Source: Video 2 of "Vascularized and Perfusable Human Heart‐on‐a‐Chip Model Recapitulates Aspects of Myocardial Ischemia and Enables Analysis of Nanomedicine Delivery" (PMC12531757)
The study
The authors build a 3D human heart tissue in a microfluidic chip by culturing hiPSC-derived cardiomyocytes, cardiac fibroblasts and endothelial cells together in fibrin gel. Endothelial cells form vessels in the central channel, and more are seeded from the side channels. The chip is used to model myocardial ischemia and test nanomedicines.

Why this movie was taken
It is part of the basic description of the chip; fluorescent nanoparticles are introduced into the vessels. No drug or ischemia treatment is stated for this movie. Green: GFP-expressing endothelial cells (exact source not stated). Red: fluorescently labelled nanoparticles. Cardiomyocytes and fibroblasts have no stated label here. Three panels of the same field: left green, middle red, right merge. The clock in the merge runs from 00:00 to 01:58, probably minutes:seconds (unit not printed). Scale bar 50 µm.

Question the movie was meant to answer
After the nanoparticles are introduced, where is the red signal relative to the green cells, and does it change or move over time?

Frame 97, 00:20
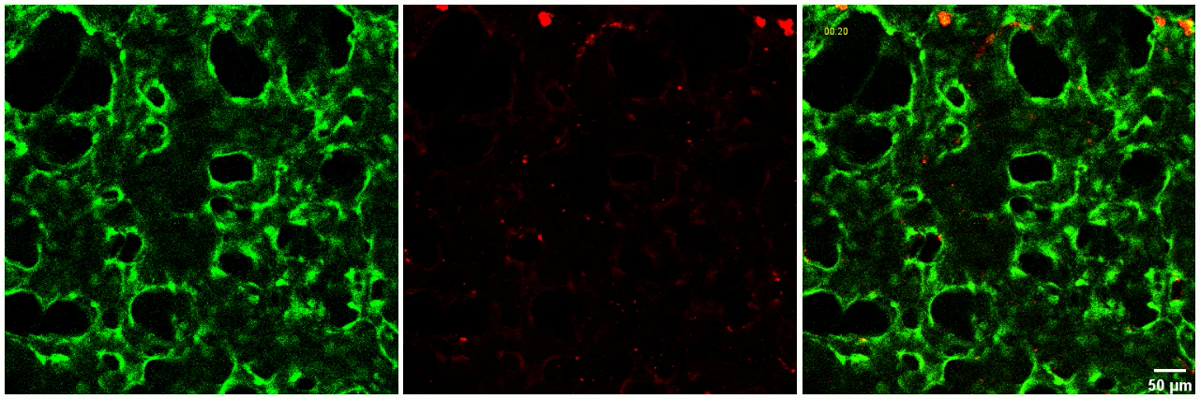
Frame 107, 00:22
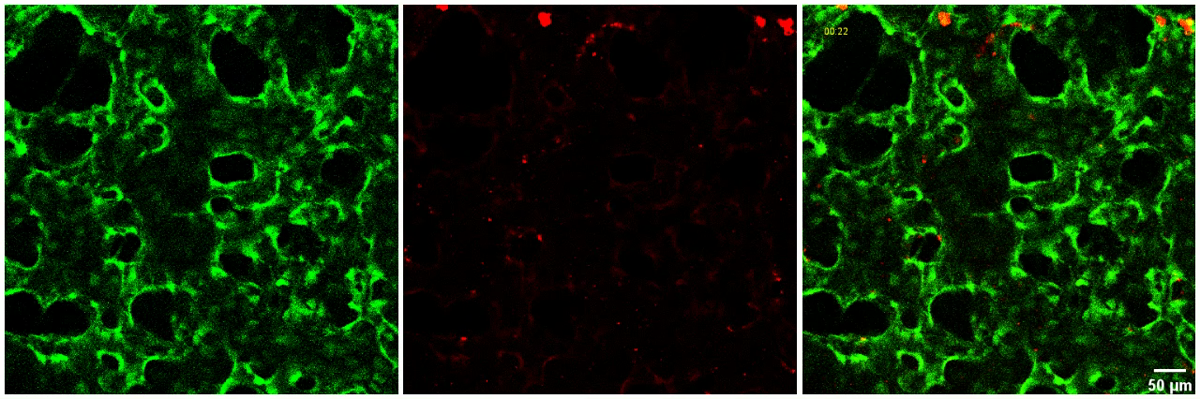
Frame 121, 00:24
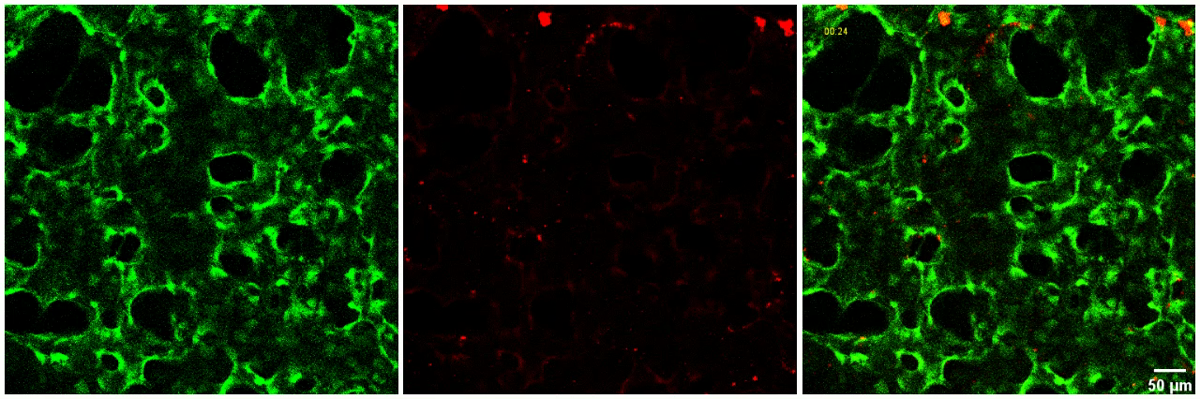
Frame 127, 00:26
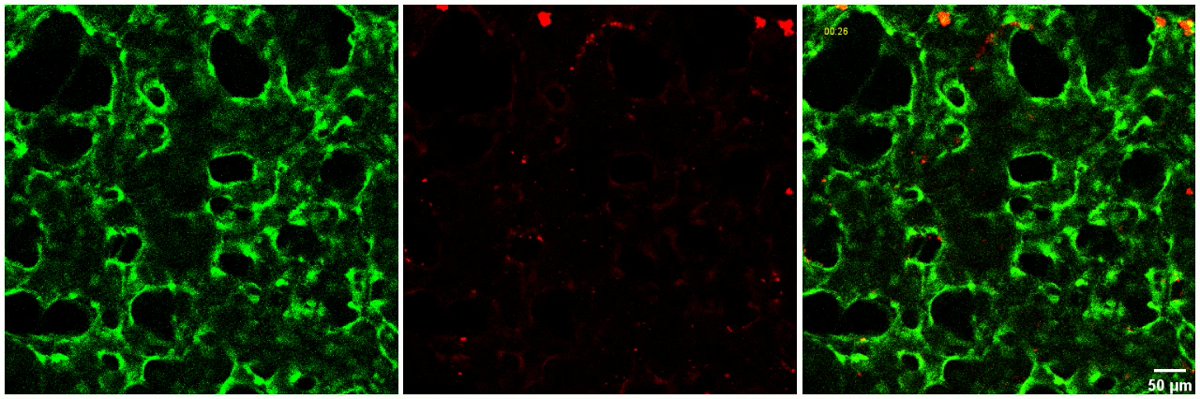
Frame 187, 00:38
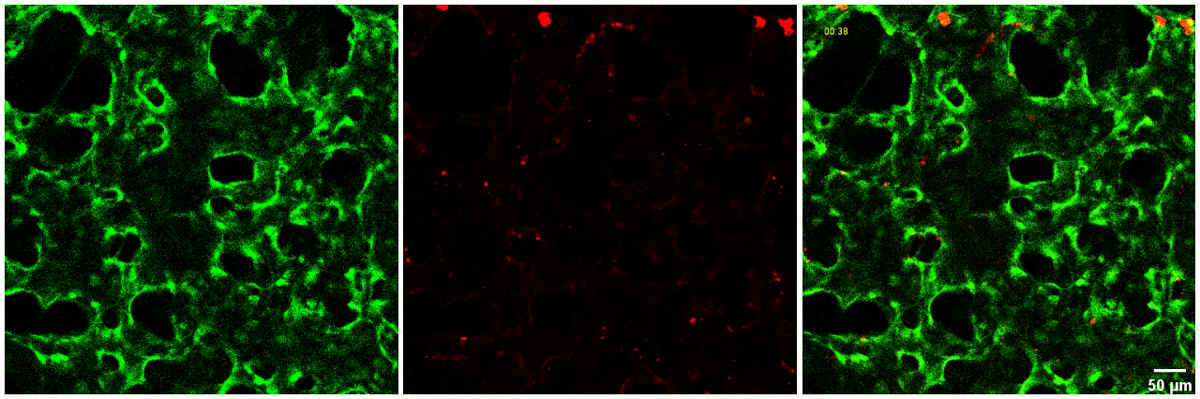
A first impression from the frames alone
The slow wall cycle may be a faster beat seen stroboscopically and partly in reverse. Seen: the lane widens by 1.5-2 µm for about four seconds, centred near 00:23, 00:39, 00:56, 01:15, 01:34 and 01:53. In two events (01:12-01:18 and 01:50-01:56) it builds over several views and drops within one; others are nearer symmetric. Known: cardiomyocyte shortening is usually faster than relaxation, so slow build and quick release is the wrong way round for a slow twitch. Inference: if views are exactly 2 s apart, a true period slightly longer than 2 s (about 2.2-2.3 s by arithmetic) would appear as 16-19 s and play backwards, giving this asymmetry. A deformation lasting about a fifth of the apparent cycle would then be a normal brief twitch. The roughly 6 s rhythm of the companion movie would be resolved at 2 s, so it does not alias to 16-19 s. Either this tissue beats at another rate or the movement has another source.

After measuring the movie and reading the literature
Slow vessel pulsing is probably a reversed heartbeat
In this one heart-on-a-chip movie the vessel walls seem to pulse slowly about every 18 seconds, but in 6 of 6 pulses the bottom of the picture moves later than the top, the opposite of a correctly timed movie from the same paper, so the pulse is probably an ordinary faster heartbeat photographed too rarely and shown in reverse order.

The tests that would settle this (another frame interval, a fast line scan, the microscope metadata) cannot be run from the published files, and the finding rests on one field in one chip.

Seen. Green vessel walls move apart and return every 16-19 s. The file contains 60 separate views 2 s apart by its clock. Six events fall within about a second of the times given, and the lane widens by 1.4-1.6 um. The apparent rise is longer than the fall in 6 of 6 events, although one is nearly symmetric. Without correcting for row timing the asymmetry is weak, 62% of 144 block-events.

The deciding measurement is one the reader did not propose. A laser scanning microscope draws the picture line by line. Video 1, from the same paper, shows lower rows running early, in calcium and in wall motion, in 5 of 5 beats: a downward scan in correct time order. In Video 2 the bottom runs late by 1.0-1.6 views in 6 of 6 events. A slow cycle of the whole field gives the other sign in simulation, while an undersampled beat played backwards gives this sign. Re-ordering real Video 1 motion backwards flips its sign as well. These controls predict the sign; the size was matched by choosing a 0.33-s scan. Read backwards, Video 2 also has the quicker shortening and slower relaxation of pooled Video 1 beats.

Inferred. The cause is a cardiomyocyte beat slightly longer than the sampling step, seen in reverse (about 85%). If the step is exactly 2 s the period is 2.23-2.28 s; 1.06 or 0.69 s remain possible. The scan direction of Video 2 is assumed from Video 1.

Against. The delay down the rows is not straight, and there is a left-right delay of 0.42 views that no scan explains, so some spread through the tissue is also needed. The fitted scan is shorter than in Video 1 (0.32 against about 0.45 s), and the rate matches neither Video 1 (about 5.8 s) nor exactly the paper's 1.04 Hz. A real slow contraction moving mainly downward at about 0.23 mm/s would also fit lag and shape (about 7%).

The paper uses this movie only for particle flow; in the passages and figures opened (1, 5, 6) the cycle is not mentioned. Undersampling of beating hearts is published (PMC7720908). What is left is a caution about reading slow vessel pulsation from this movie, with scan timing as a way to detect reversal; it is not new biology.

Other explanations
A. True slow whole-field motion (pressure, medium level, chip flexing), about 4%. For: period reads 16-19 s. Against: with a downward scan the bottom cannot lag, yet it does in 6/6. Needs an upward scan and a delay above one view interval. Flow in the described experiments is hydrostatic, but the infusion used in Video 2 is not described. B. True slow contraction travelling mainly downward at about 0.23 mm/s, slow build and quick release (endothelium, fibroblasts, vasomotion), about 7%. For: reproduces both lag and asymmetry; the horizontal gradient (-0.42) and bent row curve show that not all delay comes from the scan. Against: main delay lies along the scan axis, and the waveform mirrors the tissue's own twitch. C. Forward-aliased beat (e.g. 1.81 s), about 3%: would put the bottom early and the rise fast, opposite in 6/6 and 6/6 events. D. Registration, compression or repeated frames, about 1%: motion opposed left/right, near zero at rest, same with three flow settings, mostly away from keyframes. E. Higher alias order (1.06 or 0.69 s): same reversed finding, other rate; 0.95 Hz is close to the paper's 1.04 Hz but implies a 0.15-s scan.

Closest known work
Nearest: PMC7720908 (opened), temporal aliasing in microscopy including beating zebrafish hearts; says motion seen under undersampling need not be the actual sequence and shows a fast grid appearing slow. Same principle. Left as new: only this instance, and the use of top-to-bottom scan timing to tell reversed from forward playback, which I did not find in the passages read. PMC4428079 (opened): in-frame and inter-frame distortion when laser scanning a beating heart; same raster cause, aim is correction. PMC4263077 (opened): optical gating by heart phase; same phase folding. PMC10362508 (opened): vascularised cardiac microtissue on chip with contraction video and bead perfusion; similar tissue, no aliased cycle in passages read. PMC6230988 (abstract only): respiration aliasing in rodent fMRI; analogous.

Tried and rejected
Fixed-block rise/fall crossings: asymmetry weak, 62% of 144, because row timing was mixed; row delays were then removed. First PCA of Video 1 wall motion was dominated by flow outliers; clipped and repeated. A full 1.9-s scan with a 2.24-s beat gives a 7-view delay and does not fit. Nothing in the picture identifies the scan mode. Searches found general aliasing and gating work only.

